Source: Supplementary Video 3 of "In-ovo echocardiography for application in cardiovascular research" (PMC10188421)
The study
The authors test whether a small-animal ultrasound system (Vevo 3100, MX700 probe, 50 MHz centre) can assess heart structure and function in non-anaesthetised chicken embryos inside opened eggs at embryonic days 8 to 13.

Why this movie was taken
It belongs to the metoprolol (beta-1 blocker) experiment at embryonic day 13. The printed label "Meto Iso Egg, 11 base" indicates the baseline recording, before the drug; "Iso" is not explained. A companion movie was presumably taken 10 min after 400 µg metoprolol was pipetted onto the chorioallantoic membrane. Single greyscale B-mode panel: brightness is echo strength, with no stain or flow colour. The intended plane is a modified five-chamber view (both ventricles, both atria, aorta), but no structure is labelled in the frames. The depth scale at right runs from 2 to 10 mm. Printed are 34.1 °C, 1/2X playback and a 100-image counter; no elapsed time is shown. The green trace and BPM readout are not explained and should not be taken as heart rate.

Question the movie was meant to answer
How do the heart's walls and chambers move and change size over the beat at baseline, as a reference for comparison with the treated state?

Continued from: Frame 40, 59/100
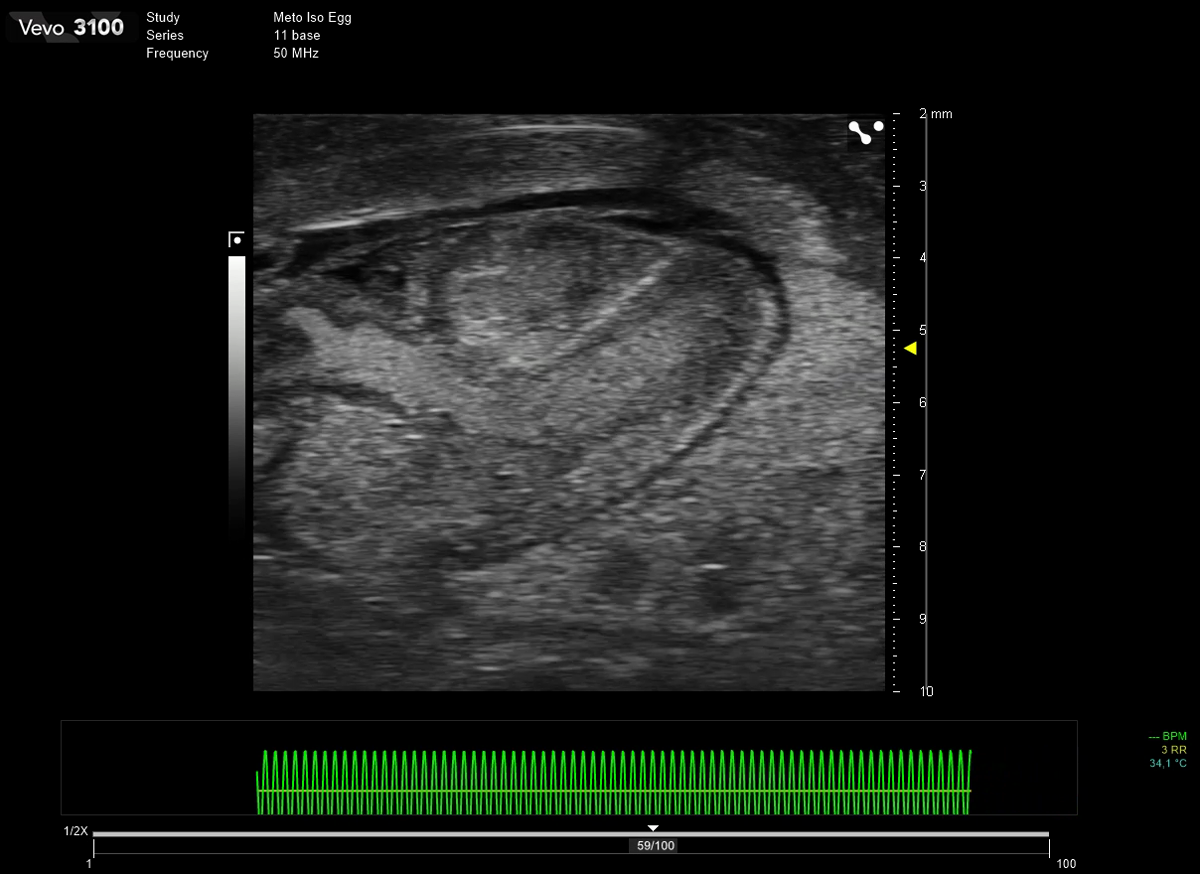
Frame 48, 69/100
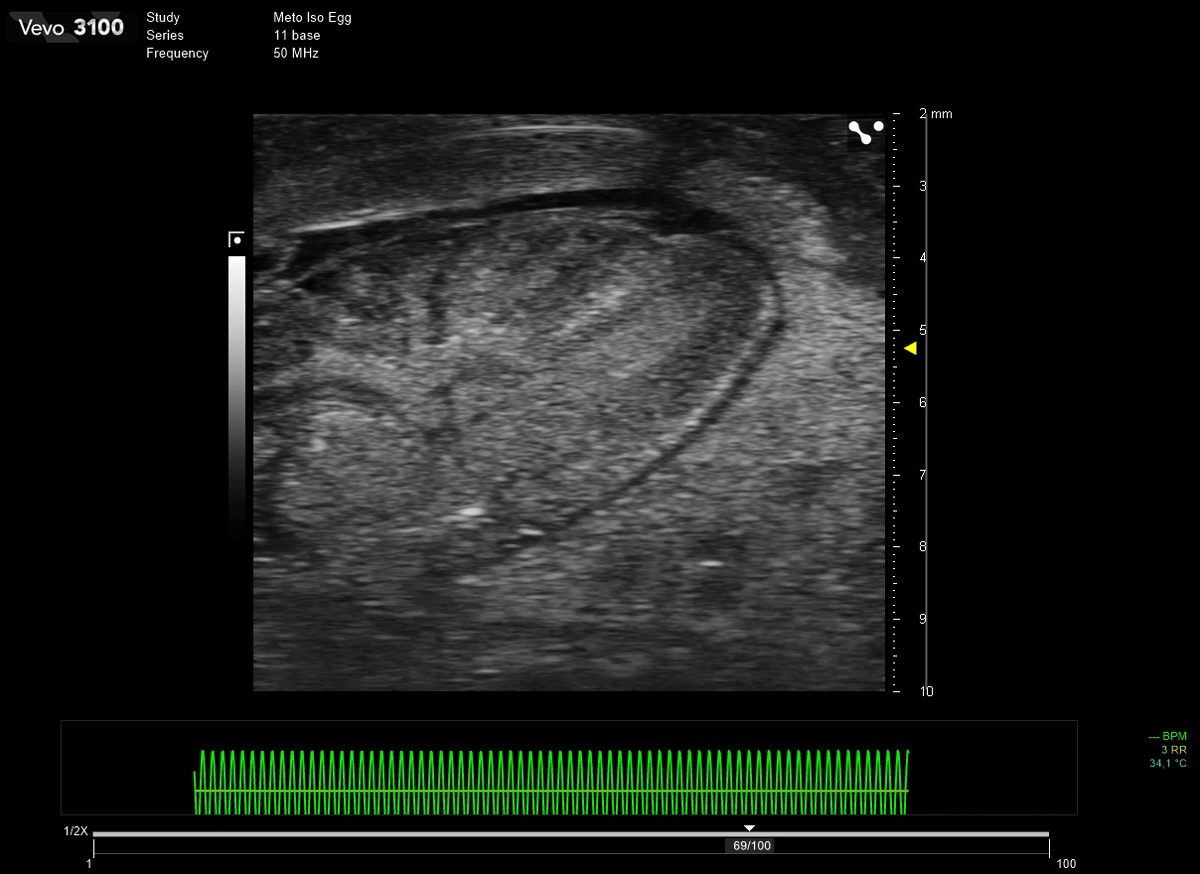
The ventricles complete their third ejection and begin to relax, with little sign yet that they are refilling. Early on, darker muscle closes in around the apex and deep wall, the even-speckled left cavity loses its borders, and trabeculae break up the right one. The bright septal streak becomes shorter and less distinct, consistent with myocytes shortening along the ventricle, although part of it may leave the plane.

The outflow channel narrows gradually, and from about 64/100 a fine dark line separates it from the ventricle and persists. The same barrier returns near the end of each ejection, so it is probably the closed outflow valve rather than only a squeezed muscular outlet, and ejection has probably ended by then. Only later does the apical muscle brighten, while the atrium keeps its rim and rounded, full interior. That again places relaxation before atrial emptying, so ventricular pressure is probably still falling toward the point where the atrioventricular valves open. The junctional echo has already drifted roughly 0.3 mm back from its most apical position, so the base has begun a slow recoil, with most of its return still ahead.

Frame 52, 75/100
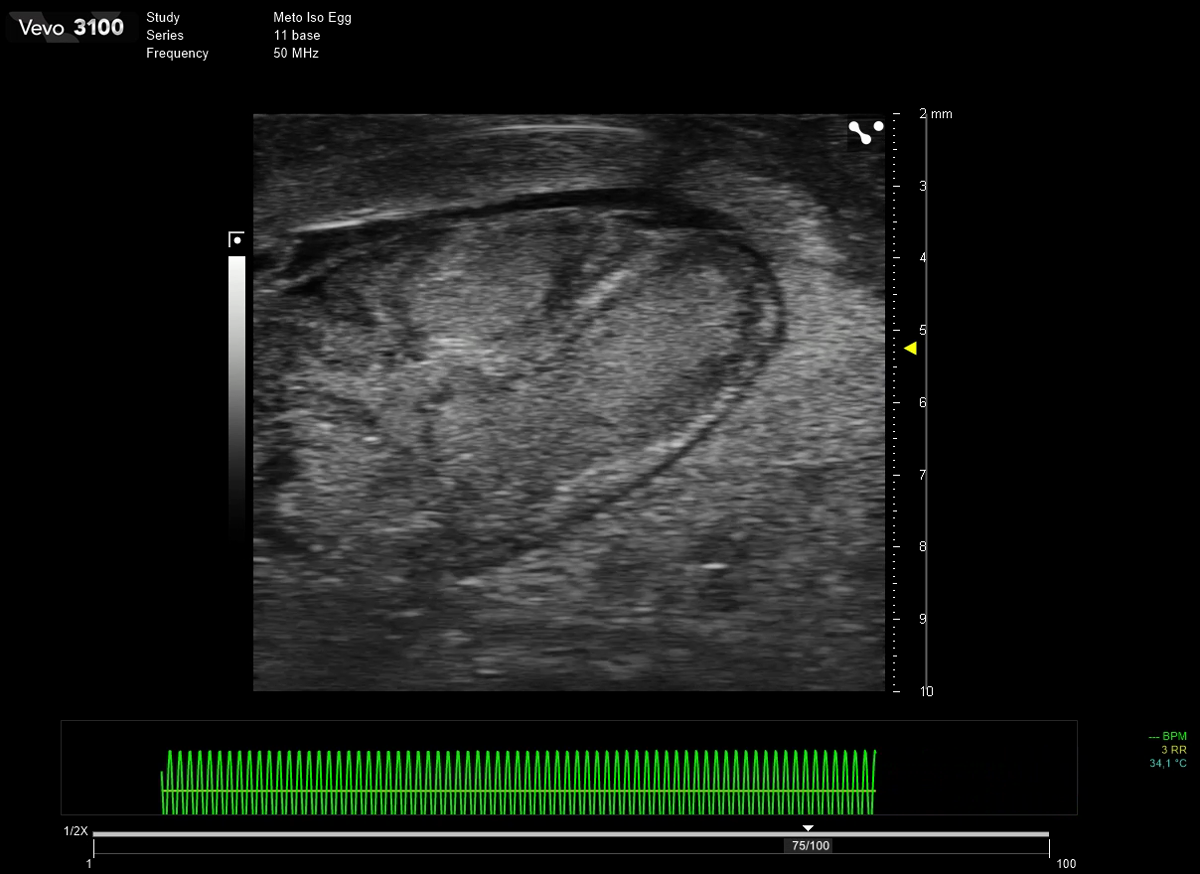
The ventricles refill in a quick burst and then settle, the fourth filling in this recording and on the same course as before. Nearly all the change falls within the first three or so images of a roughly 21-image beat. The atrium's rim breaks up just as fine, even speckle appears in the right cavity. The left cavity then broadens toward the apex, and the septum sharpens again beside its dark muscle. The junctional echo slides baseward as it stretches and fades, so the base is probably springing back over the atrial blood.

Such speed suggests that elastic recoil, perhaps from titin compressed during contraction, helps pull blood in once calcium is cleared, though pressure in the filled atrium would also push. The last images barely differ, so flow has probably slowed as pressures equalise. I still see no separate atrial squeeze. If metoprolol slows the beat, this quiet phase would be expected to lengthen most.

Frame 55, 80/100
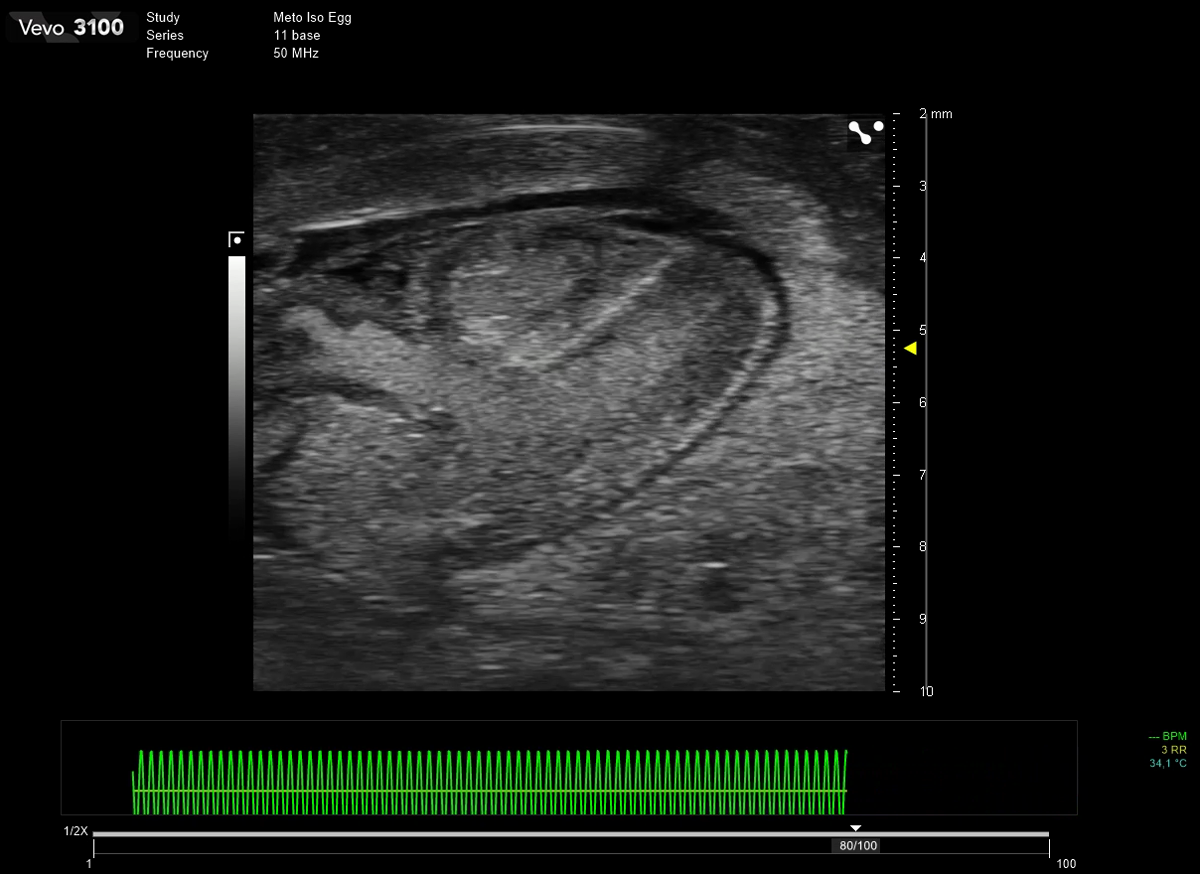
The ventricles leave their filled pause and start a fourth ejection, again about 20 images after the last. The cavities are still broad as the septum's bright edge lengthens and the outflow channel becomes faintly visible, so the activated myocytes are probably building pressure. Within about an image the channel opens clearly into the left cavity, then lengthens as blood presumably enters the aorta. Dark muscle thickens around the apex and encloses a smaller, rounder right cavity, whose basal edge moves apexward. The atrium regains its speckled interior and part of its rim, as in earlier beats.

The septum stays nearly straight while both cavities narrow, suggesting similar pressures on its two sides. That would fit embryonic circulation, where the ductus arteriosi let the right ventricle bypass the lungs and eject against systemic pressure, but the vessels are not shown here and one plane cannot measure pressure. Any atrial squeeze just before ejection remains unresolved.

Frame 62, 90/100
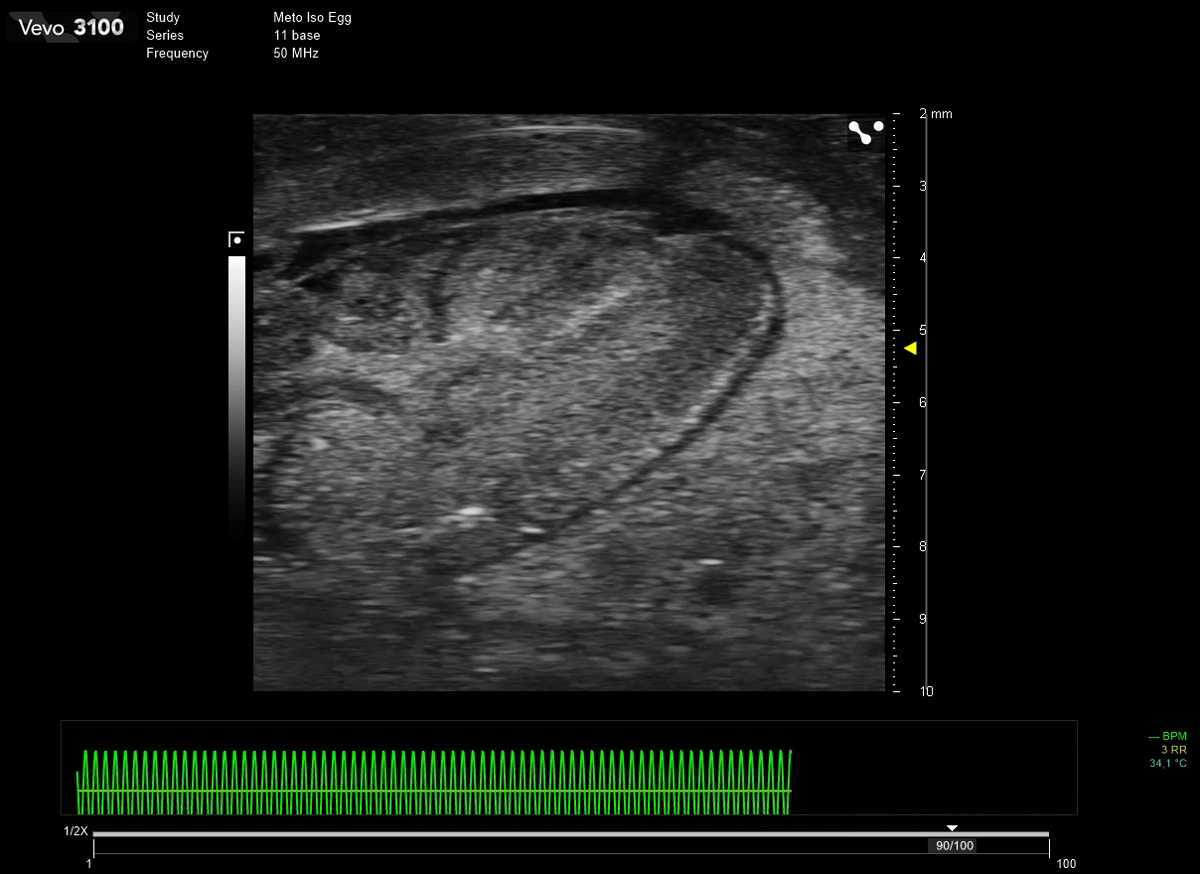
The ventricles complete their fourth ejection and begin to relax, without visibly refilling. The right cavity shrinks and breaks into coarse mottling, trabeculae erase the left cavity's borders, and the septal streak shortens. The base stops descending early: the junctional echo appears within about three images at its most apical point, then drifts roughly 0.3 mm back toward the base as it brightens. Shortening along the ventricle therefore seems to peak well before the cavities look smallest, and late emptying probably depends more on inward squeezing of the walls and trabeculae. From about 86/100 a fine dark line again spans the outflow mouth, probably the closed valve, so the channel's later narrowing more likely reflects blood leaving the aortic root, or movement out of plane, than continued ejection.

The dark band between outflow and atrium bends into an arch over the rounding, speckled atrium, as expected if venous blood is still distending it behind closed atrioventricular valves. A mottled compartment superficial to the outflow also rounds up and takes over part of a dark gap, possibly the other atrium's appendage filling. The apical muscle is only starting to brighten and the atrium keeps its rim, so filling has not visibly begun.

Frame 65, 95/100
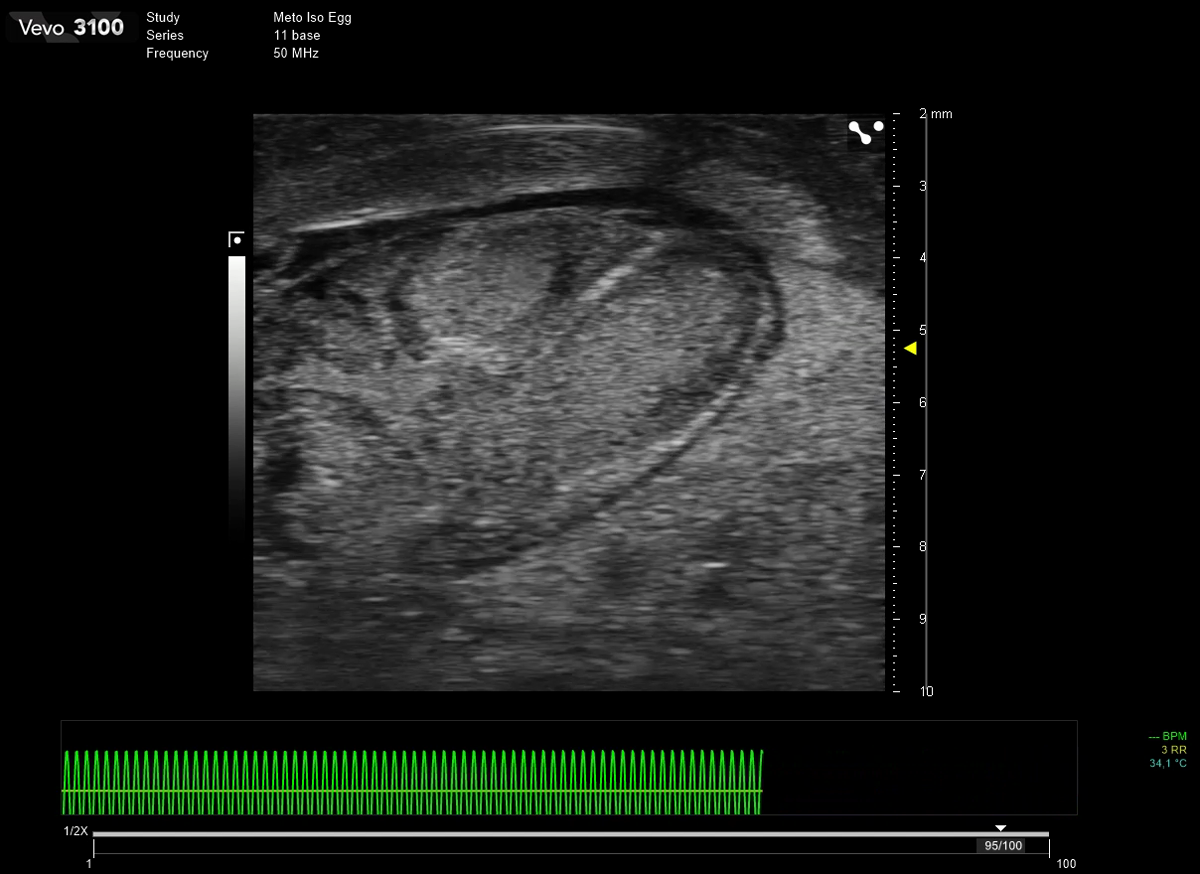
The ventricles relax and then refill in another quick burst, about 20 images after the last one. Relaxation visibly comes first: the left ventricle's apical interior brightens, leaving a thinner dark outer wall, while the atrium keeps its arched rim and the junctional echo has barely moved. Within about an image, that echo slides baseward and fades, the atrial outline breaks up, and even speckle fills the right cavity. The speckle between atrium and left cavity briefly draws into streaks, as fast inflow could produce, though a single image is weak evidence.

By the end the left cavity reaches toward the apex, and the septum is crisp beside dark muscle. The mottled compartment superficial to the outflow loses its rounded outline as the dark gap beside it reopens. Its emptying as the ventricles fill supports the atrial appendage reading, although it may simply shift with the recoiling base. With both atrial regions apparently giving up blood as the ventricles relax, no separate atrial contraction is needed to explain this early filling.

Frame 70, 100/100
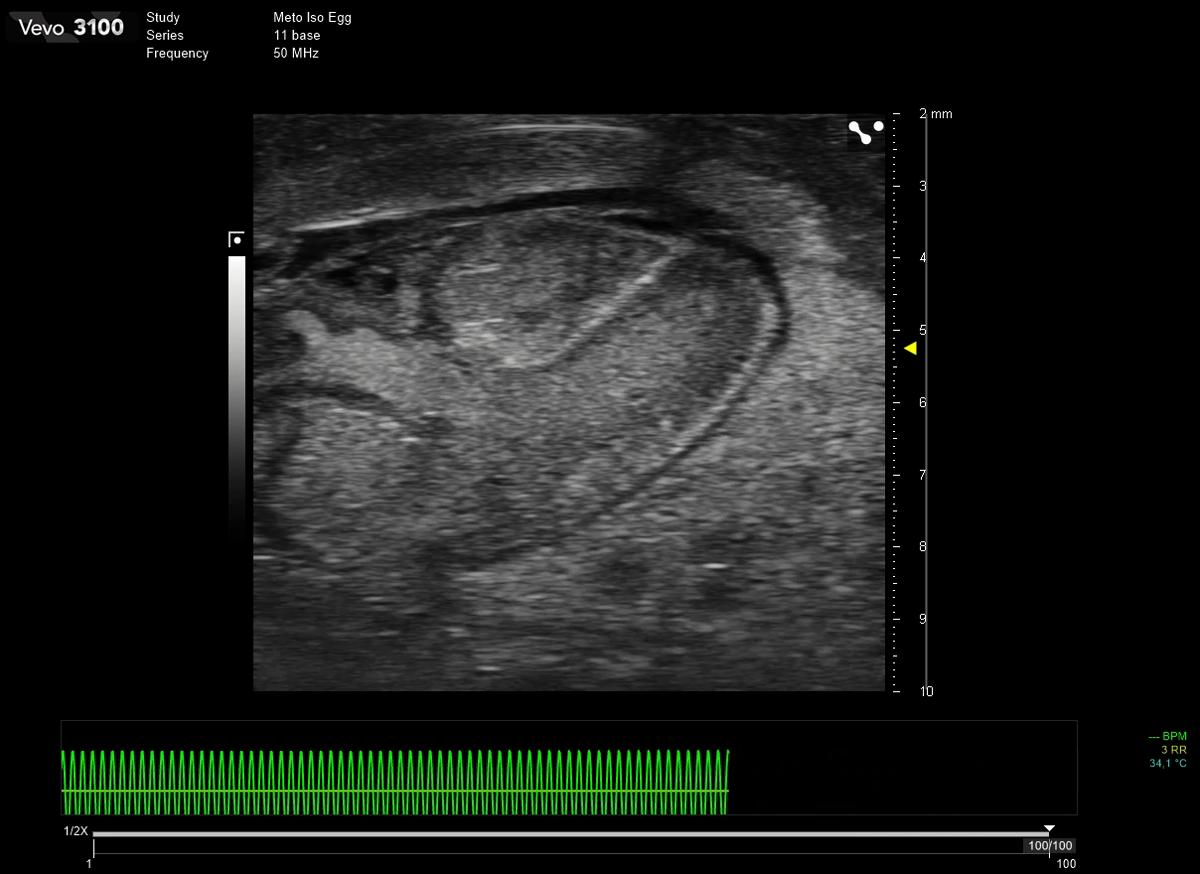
The ventricles finish their filled pause and begin a fifth ejection, about 21 images after the last, so the baseline recording ends early in systole. At first both cavities stay broad, and the atrial region keeps the blurred rim and coarse speckle it took on as the ventricles filled, changing no more than the rest of the resting heart. I therefore see no atrial squeeze in this pause. One could still fall in the single step between the last resting image and the open outflow, where the onset of ventricular contraction would hide it.

The outflow channel then opens wide within about two images, and its uninterrupted speckle runs into the left cavity, probably as blood enters the aorta. The right cavity rounds up inside thicker dark muscle, while the septal edge becomes long and sharp. The left cavity has narrowed little, so most ejection still lies ahead. The atrium's arched rim returns at once, consistent with base descent restarting its filling.

The matching timing and sequence of these beats give a stable reference for metoprolol, although this view alone cannot give rate or volumes.

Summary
This unanaesthetised day-13 chick heart repeats one filling-and-ejection cycle about every 21 images, covering nearly five beats. Pacemaker activity and calcium release presumably trigger each ventricular contraction. At 1/100 the heart is near end-systole, with mottled, squeezed ventricles and a full, rounded probable atrium. By 8/100 the ventricles have relaxed and taken in blood while the atrium loses its outline. By 16/100 muscle thickens inward, a smooth outflow channel opens, probably toward the aorta, and the atrium refills as the base moves apexward. Filling bursts return around 29, 50, 71 and 93/100; ejection is under way at 41, 59, 80 and 100/100. A fine dark line, probably the closed outflow valve, spans the outflow mouth again from about 21, 44, 64 and 86/100, and the ventricles are relaxing by 48, 69 and 90/100. Most filling comes in a quick burst after relaxation, probably helped by elastic recoil and atrial pressure, followed by a brief quiet filled phase. No atrial contraction was resolved, and the recording ends in early systole.

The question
Partly answered. At baseline the walls thicken inward, the base moves toward a nearly fixed apex, and both ventricular cavities narrow as the outflow channel opens (59, 80 and 100/100). Adult pigeon hearts move the same way (PMC7912189). Base descent peaks within the first few images of ejection; the junction then drifts roughly 0.3 mm back before filling and returns quickly once it starts. The walls then thin as the ventricles refill and the probable atrium loses its outline (29/100; also 8, 75 and 95/100). The repeated order gives a usable qualitative reference. Heart rate cannot be derived without elapsed time, and blurred wall–blood borders, incompletely resolved valves and possible out-of-plane motion prevent reliable volumes or ejection fraction. Chamber names remain inferred. In the companion recording labelled "2xmeto" the cycle takes about 29 images instead of 21. If its images are equally spaced in time, that beat is about a third longer, as beta-1 blockade would predict, but the egg's identity and the imaging plane are not confirmed to match.

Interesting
First, apical muscle brightens while the atrium is still full (48, 69 and 92/100) and the probable outflow valve line is already in place. Relaxed muscle may scatter more strongly, marking relaxation before filling; moderate confidence, since plane shift or blood between trabeculae could mimic it. Calibrated backscatter with simultaneous inflow Doppler and ECG would test this.

Second, early filling is rapid and then nearly stops, and no atrial squeeze is seen in the pause. A small change in the atrium and ventricles does recur just before the outflow opens (35, 56 and 77/100), but it could be atrial contraction or the first ventricular activation. Relaxation and recoil may fill these ventricles more than atrial contraction does, although in adult pigeons the atrial inflow wave is the faster one (PMC6958432). Confidence in the burst is fairly high, in its cause low. Pulsed Doppler of early and atrial inflow waves, before and after metoprolol, would separate them.

Third, the septum stays nearly straight during ejection (59, 80 and 100/100), as similar ventricular pressures would predict when the two ductus arteriosi connect both outflows (PMC6428269). Confidence is low from one plane. Short-axis imaging and micropressure recordings from both ventricles, with ductal flow measured, would test it.

